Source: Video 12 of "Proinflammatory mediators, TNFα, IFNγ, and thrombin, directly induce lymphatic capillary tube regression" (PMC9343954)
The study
The authors grow human dermal lymphatic endothelial cells (LECs) as networks of tubes in 3D collagen or fibrin gels, in serum-free medium with five growth factors, and test how proinflammatory mediators and drug mixtures affect the networks.

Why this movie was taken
It is one of a fibrin series comparing drug mixtures. LECs were cultured for 48 h with FIST (forskolin, IBMX, SB239063 and tubacin). The medium was then changed to FISTSB (FIST plus 25 µM SB415286, a GSK3β inhibitor) together with TNFα (10 ng/ml), IFNγ (10 ng/ml) and thrombin (1 µg/ml). The movie covers 48–72 h of culture. It is a single monochrome field with a 10x objective and no fluorescent marker described; images were taken every 10 min and are shown at 12 frames/s. There is no printed clock or condition label; identification rests on the file number and supplementary legend. Scale is not stated.

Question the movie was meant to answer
What happens to an LEC network in fibrin over 24 h with these three mediators and FISTSB present?

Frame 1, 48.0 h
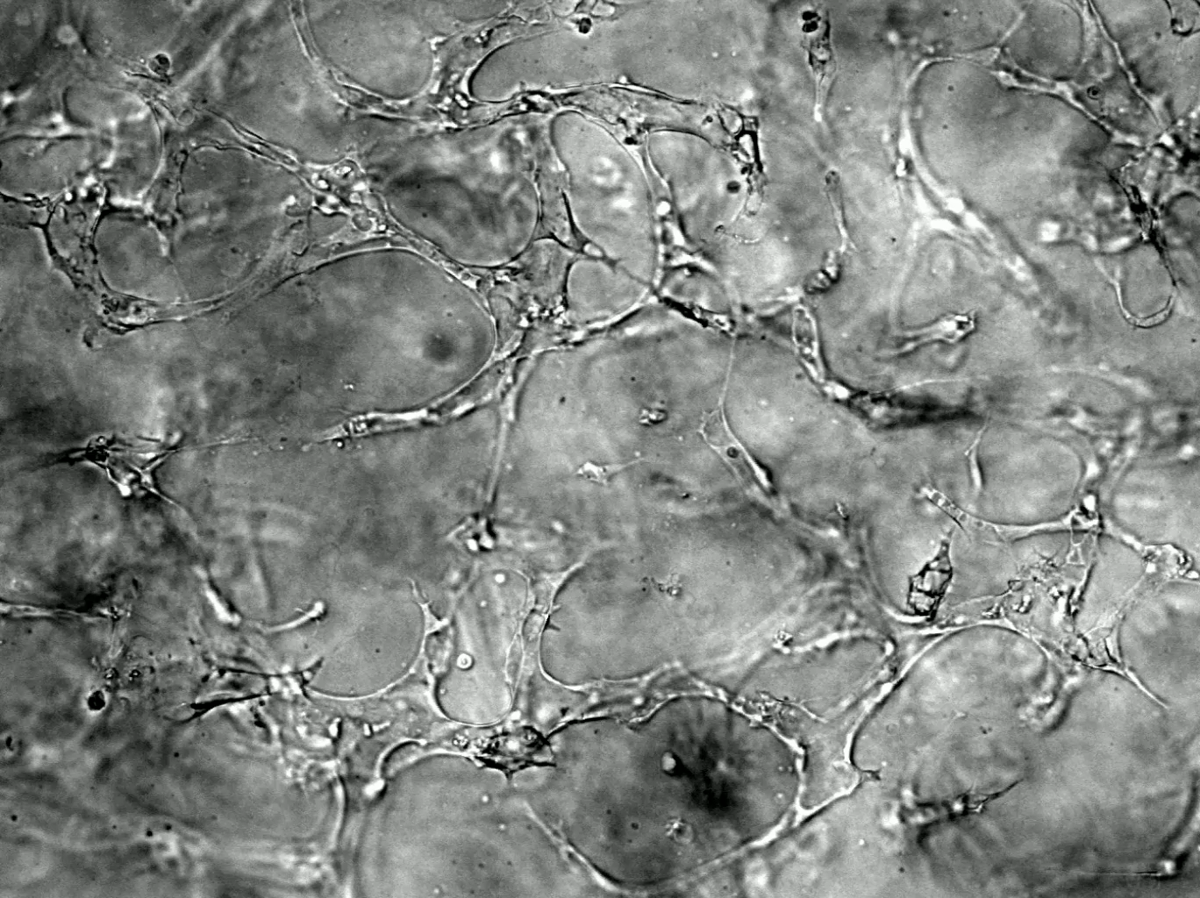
The system is a young lymphatic capillary plexus built by human dermal LECs alone in a 3D fibrin gel. Cells have joined end to end into branching strands that meet at thicker multicellular nodes and enclose cell-poor patches of matrix; strands blur where they leave the focal plane. Paired refractile walls along some segments suggest lumens, but transmitted light cannot prove that they are open. Thin processes extend from several strand tips, a few cells lie isolated, and one cell body is divided into large clear compartments, possibly vacuoles. Scattered dark, rounded bodies may be dead cells or debris, so some loss probably preceded this point.

Tubes like these depend on cell–cell junctions, integrin grip on the matrix, and cytoskeletal support. FIST supports them by raising cAMP (forskolin, IBMX), inhibiting p38 (SB239063) and blocking HDAC6, which preserves acetylated microtubules (tubacin). SB415286 now adds GSK3β inhibition. Against this, TNFα and IFNγ drive inflammatory signalling through NF-κB/p38 and STAT1, while thrombin activates PAR receptors and Rho-dependent contraction; in other endothelial cultures such mediators cause capillary regression.

At 48 h the network is extensive and largely connected, a baseline for judging whether tubes persist, remodel or collapse.

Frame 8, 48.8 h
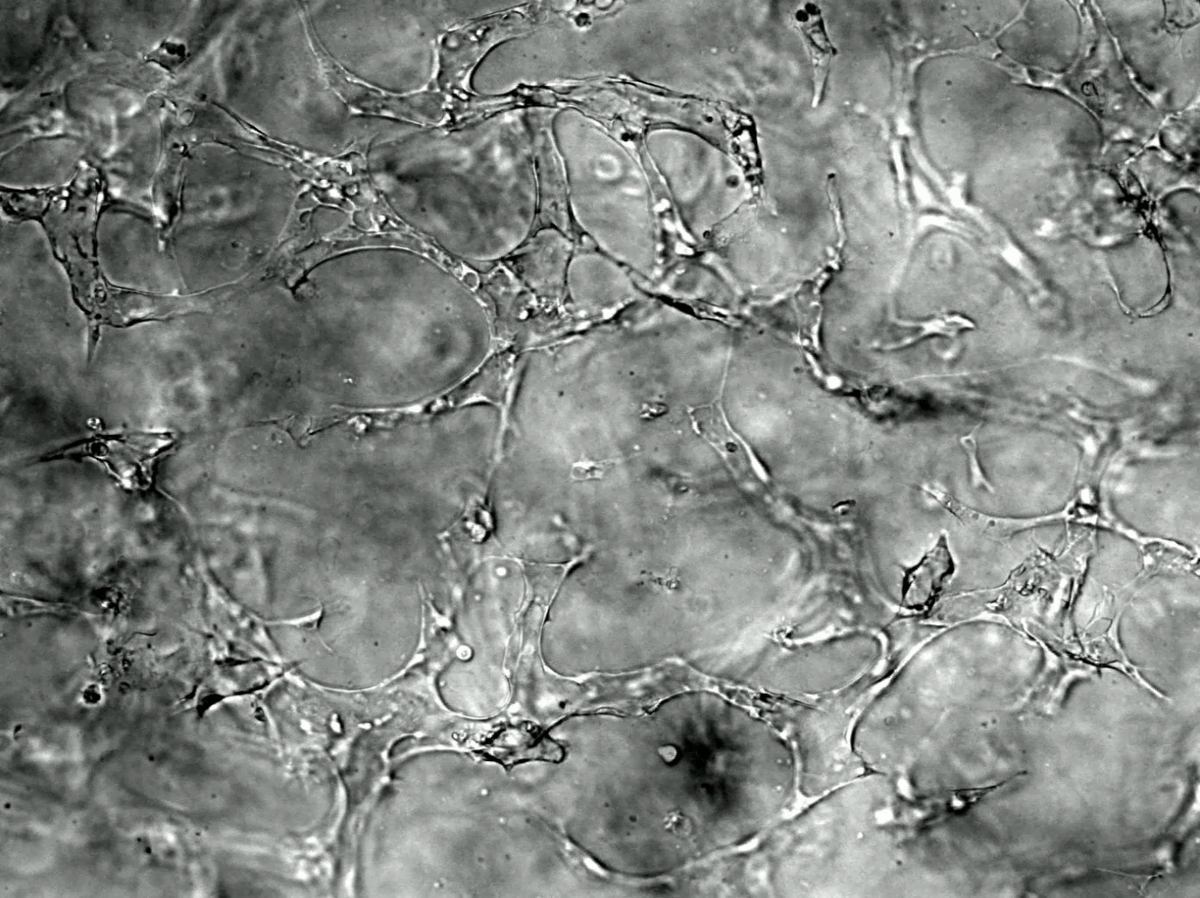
The LEC network stays connected over this first 50 minutes but is being actively remodelled, with cells gaining, thinning and pulling back individual contacts. At the upper-left node the cells spread and send a pointed process into the fibrin, while the strand leading from it toward the upper plexus thins to a fine thread. Below the central plexus, a process now stretches across between neighbouring strand tips. Elsewhere, a small isolated cell draws in its long thin extension. Rac/Cdc42-driven protrusion and Rho-driven retraction probably coexist here; thrombin could favour the latter, but ordinary plexus remodelling would look similar.

The compartmented cell progressively loses its internal partitions until one large clear space remains, consistent with vacuoles fusing. Such coalescence is a known route to endothelial lumens (PMC7307772), although swelling of a stressed cell could also explain it.

No widespread collapse is visible, but this is too early to credit FISTSB with protection.

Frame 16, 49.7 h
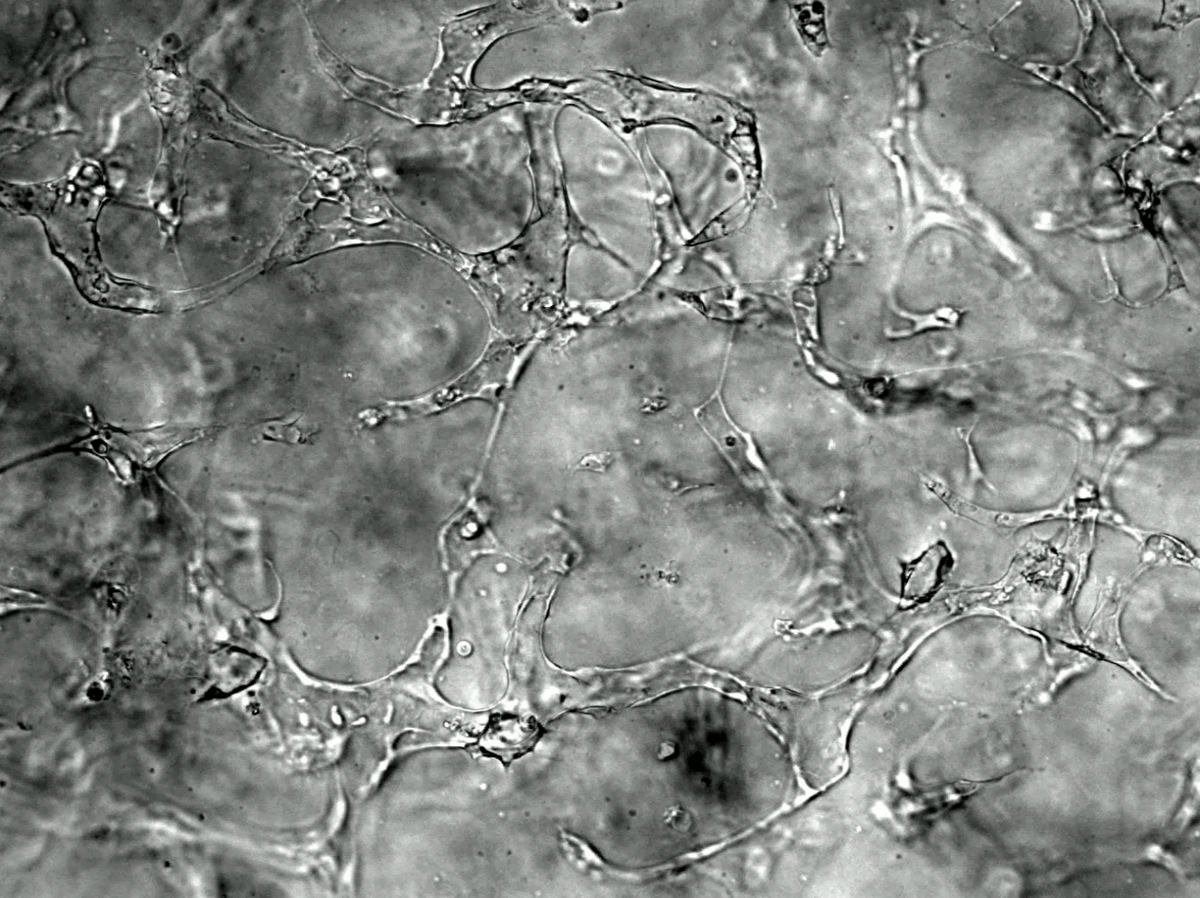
The LEC network is exchanging contacts, not simply losing them. At the right end of the upper plexus, cells extend a process inward from a loop's free tip and now close the loop. At the upper-left node, the spike in the fibrin withdraws while its thinned strand to the plexus broadens into a smooth curve, so that thinning was reversible. Tension along the strand may be recruiting cytoplasm into it.

Elsewhere contacts fail. Below the central plexus, the leftward strand shortens to a blunt tip and leaves a small cell or fragment behind, and a lower strand tip also rounds off. The isolated cell draws in more of its tail. Actomyosin pulling against weak integrin adhesions would do this; thrombin-driven Rho could contribute, but its share cannot be separated here.

The formerly compartmented cell keeps its single clear space without growing, giving no sign yet of joining a neighbouring lumen. The network's main framework is still intact.

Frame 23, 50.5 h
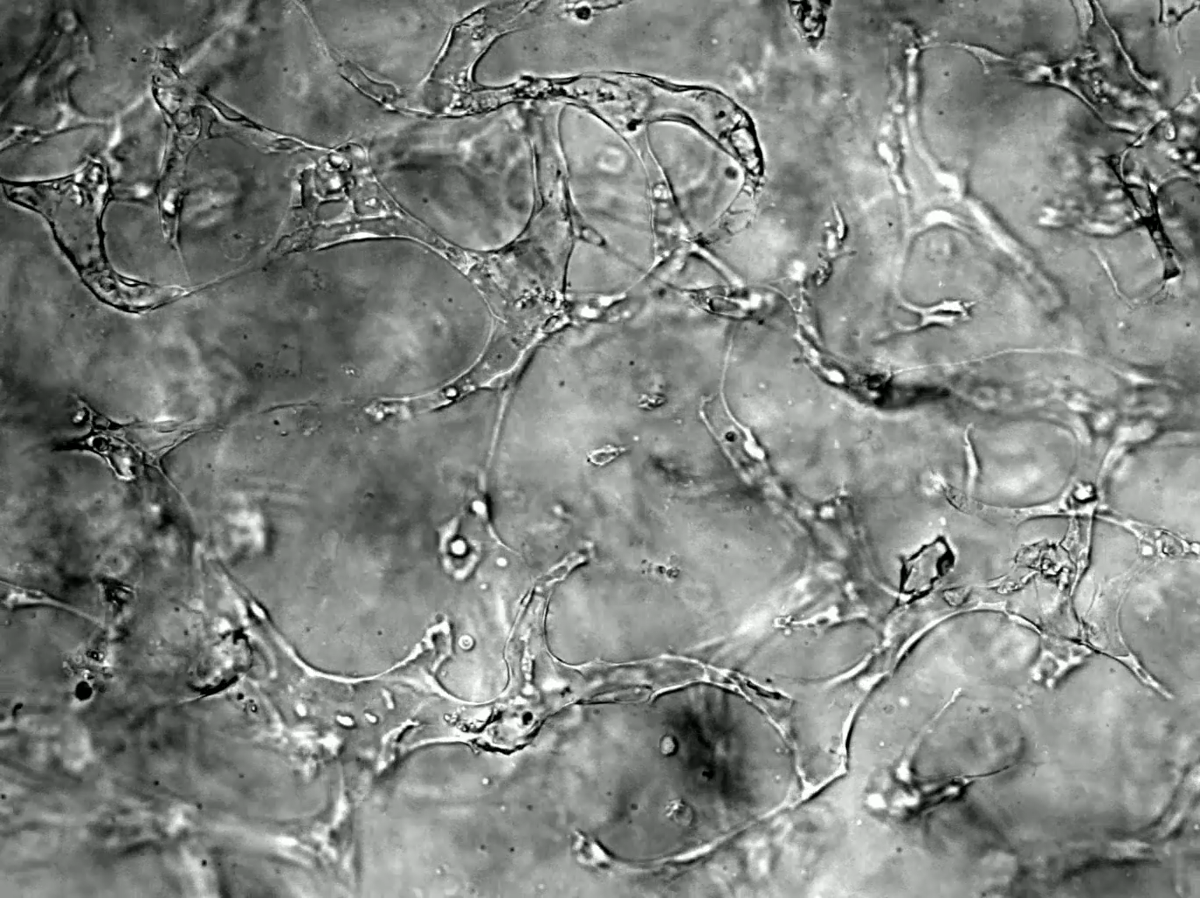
The LEC network loses one of its long links: the cell bridging the upper and lower plexuses lets go at its lower end. Its leg thins and releases by about 50.0–50.2 h, the cell recoils into a compact body hanging from the upper thread, and the lower plexus is left with a blunt stub. Release at one end suggests that contractile pull exceeded junctional or integrin grip there. A rounder, brighter inclusion in the recoiled cell could be a vacuole or an early sign of stress.

Protrusion continues. The neighbouring lower strand pushes its tip further into the fibrin, while the left-hand small cell stretches into a fine line between the left node and the strand tip below the central plexus, a tentative bridge. Below that node, the cells withdraw a hooked process and the sheet's edge becomes a smooth arc, as expected of a margin under tension.

The upper arch looks broader and more tube-like, though focus may contribute. So far loss is local, with no general collapse; thrombin's role remains unproven.

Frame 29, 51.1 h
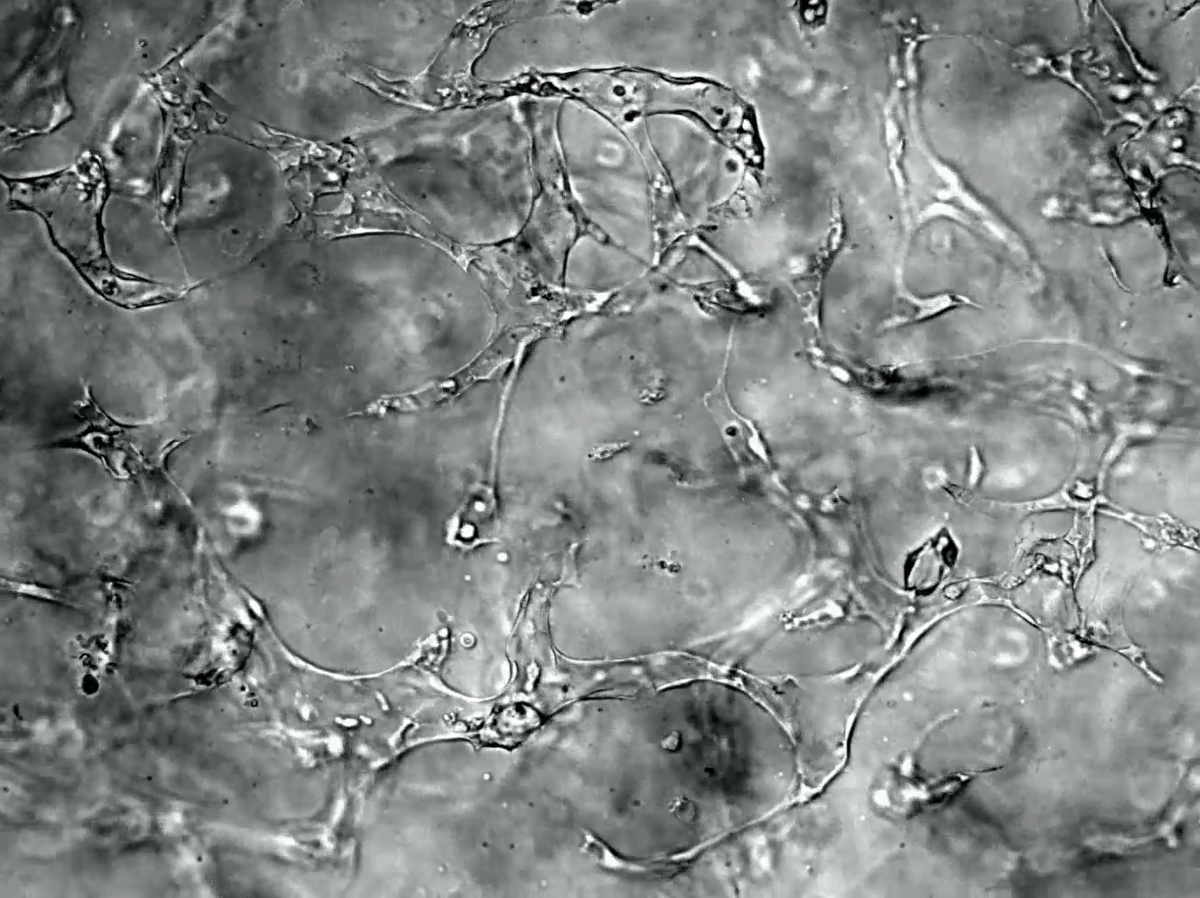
Retraction now outpaces new contact formation in the LEC network. The tentative bridge below the central plexus fails: the left-hand node pulls back to a pointed stub and leaves only a remnant near the facing strand tip. At the plexus's right end, the cell linking it to the neighbouring strand shortens into a compact body, apparently opening a gap, and a long thread above the plexus also disappears. The loop closed earlier looks interrupted again, though focal change makes this less certain.

The hanging cell draws in its trailing processes while its tether thickens, so cytoplasm is probably moving back toward the strand; its round inclusions persist. Actomyosin tension overcoming junctions or fibrin adhesions fits these changes and could include thrombin-driven Rho activity. The cell with the single clear space narrows instead of expanding, weakening the lumen-forming interpretation.

Protrusion is not abolished: one tip in the right-hand network rounds up, then extends a new point. The multicellular framework survives.

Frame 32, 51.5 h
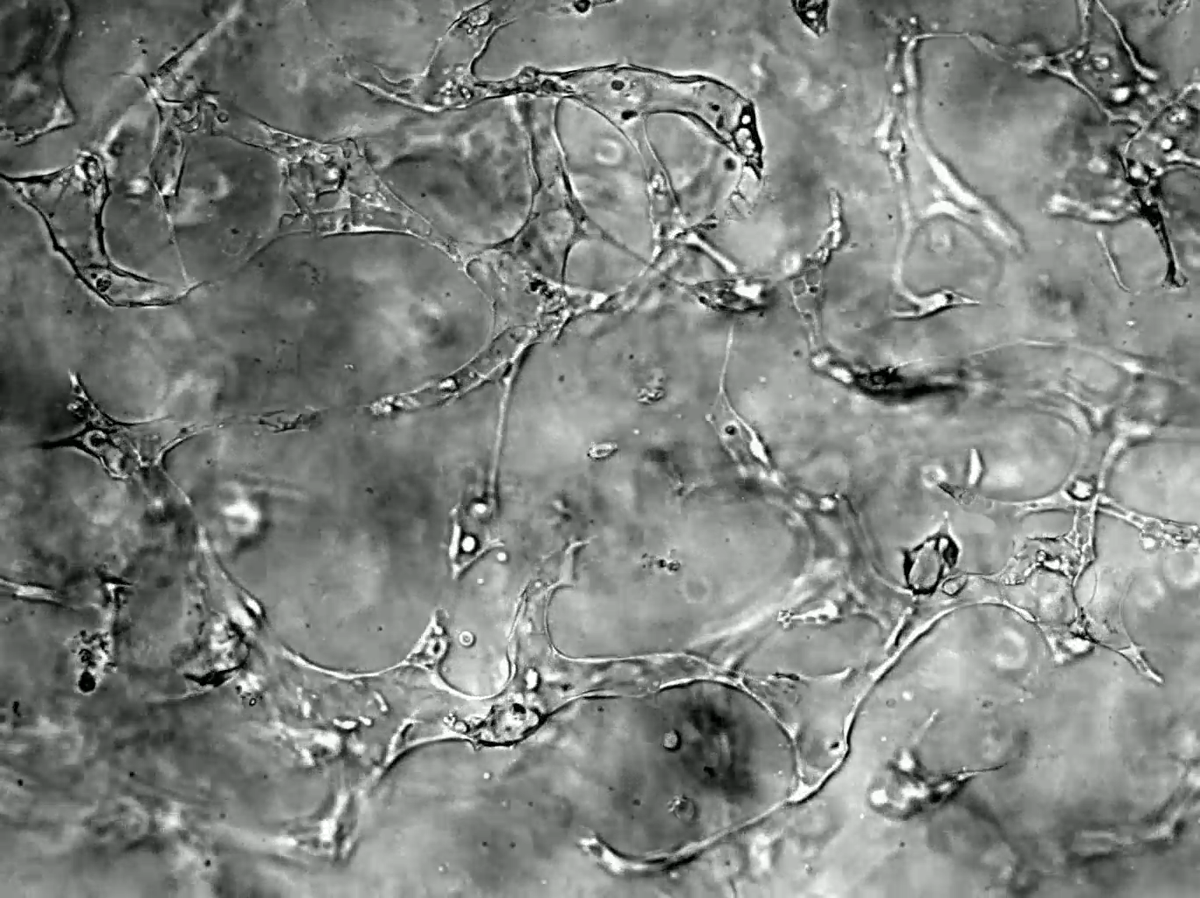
The LEC network partly reverses the recent losses by rebuilding the failed bridge below the central plexus. The small cell or remnant left in the gap spreads into a curved, loop-like process by 51.4 h, tied to the facing strand tip by a slender thread, while the left node's stub lengthens toward it from the other side. By 51.5 h they appear joined by a fine thread with this small body along it. Such rapid regrowth suggests that Rac/Cdc42-driven protrusion still works, perhaps guided by a fibrin track or by threads left from the earlier contact; whether a stable junction has formed is unclear.

The hanging cell also resumes probing, drawing its lower side into a point despite its inclusion. In the strand right of the plexus, clear compartments progressively enlarge and separate, probably vacuoles; these could feed a lumen or reflect stress. Retraction continues in the forked strand beyond, whose lower arm shortens.

Retraction's lead at 51.1 h was therefore temporary, at least locally.

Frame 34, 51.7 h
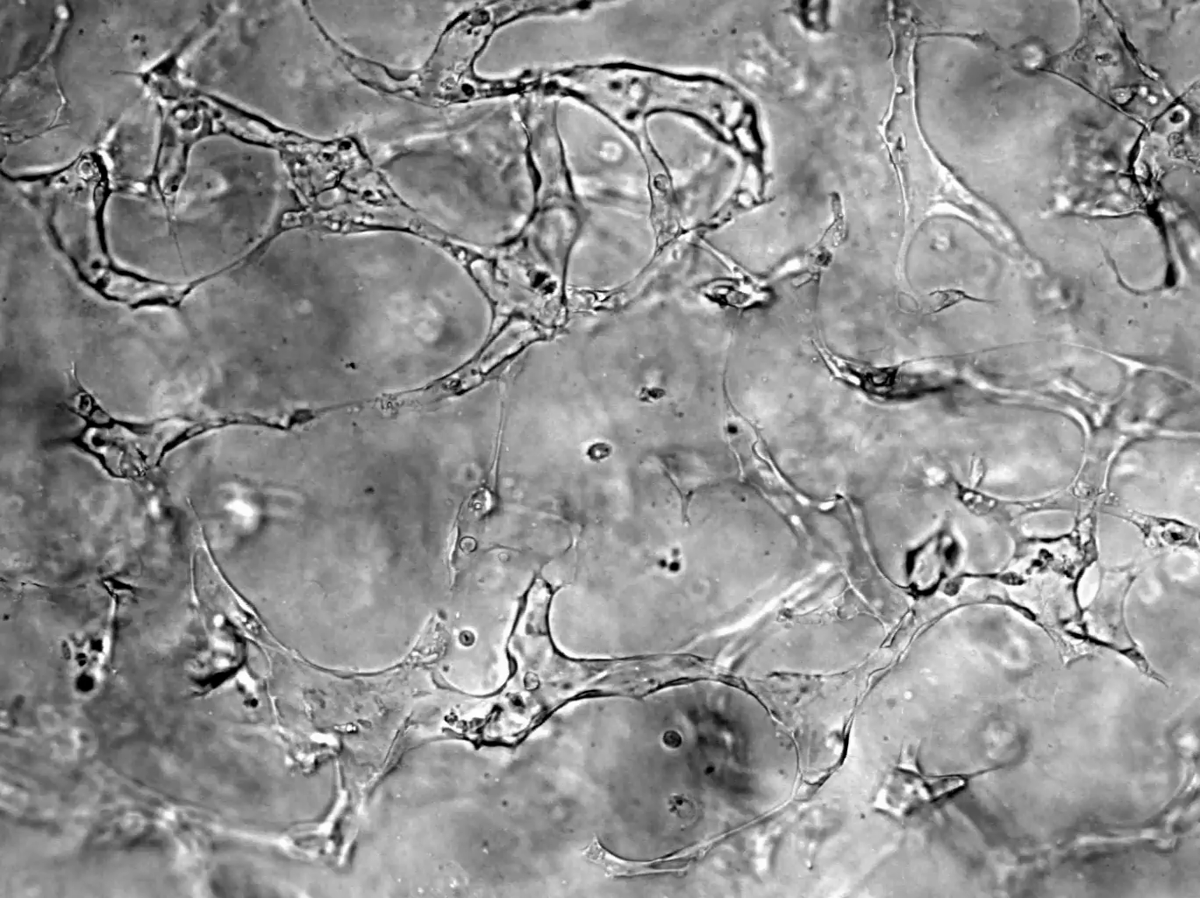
The LEC network shows no reliable change in tube shape here. The image at 51.6 h simply repeats that at 51.5 h, so it says nothing about cell activity, and at 51.7 h walls and vesicles across the whole plexus change contrast together. Cells do not remodel in such synchrony, so this is mostly a shift in focal plane, possibly with a break in recording; the darker, thicker-looking walls are not evidence of tube growth or lumen opening.

The new plane does clarify connections. The bridge between the left node and the strand below the central plexus is now traceable as a continuous thread with a small cell body on it, supporting the reconnection. Fine processes also seem to span the hanging cell and the lower strand tip, a possible re-link, though they could simply have come into focus.

The right-end loop of the upper plexus looks continuous, so its reported interruption at 51.1 h was probably partly focal. The hanging cell's bright inclusion now looks like a pale ring, so its brightness was no guide to stress.

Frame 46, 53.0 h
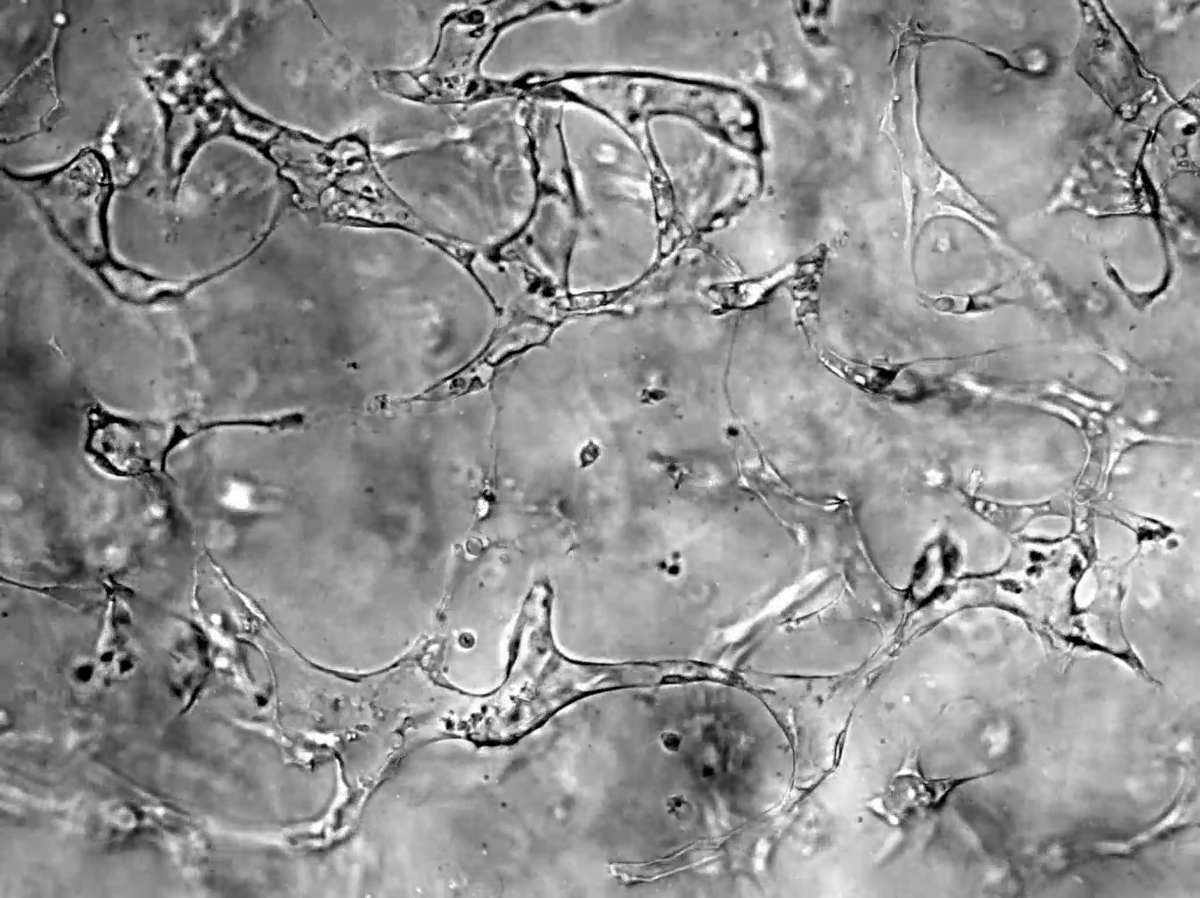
The LEC network makes and breaks links at once, with cells pouring cytoplasm into some fine contacts and abandoning others. At the right end of the central plexus, the compact end cell withdraws its upward arm and, from about 52.4 h, sends a vesicle-rich extension down the thin line leading to the neighbouring strand. It now nearly or fully bridges the gap reported at 51.1 h. The thread may have acted as a track; the compartments inside could be vacuoles or blebs. Nearby, a small cell below the tall right-hand strand reaches across to a side branch and appears to close a loop.

The rebuilt bridge from the left node has again thinned, leaving a blunt tip and at most a faint thread, so it never matured into a strong junction. The hanging cell slims into a fine line that appears to reach the lower strand tip, strengthening the possible re-link. A compartmented cell at the far right shrinks to a dark, compact body, either retracting or dying.

The thicker tubes persist while slender links turn over; without controls, neither thrombin nor FISTSB can be assigned a role.

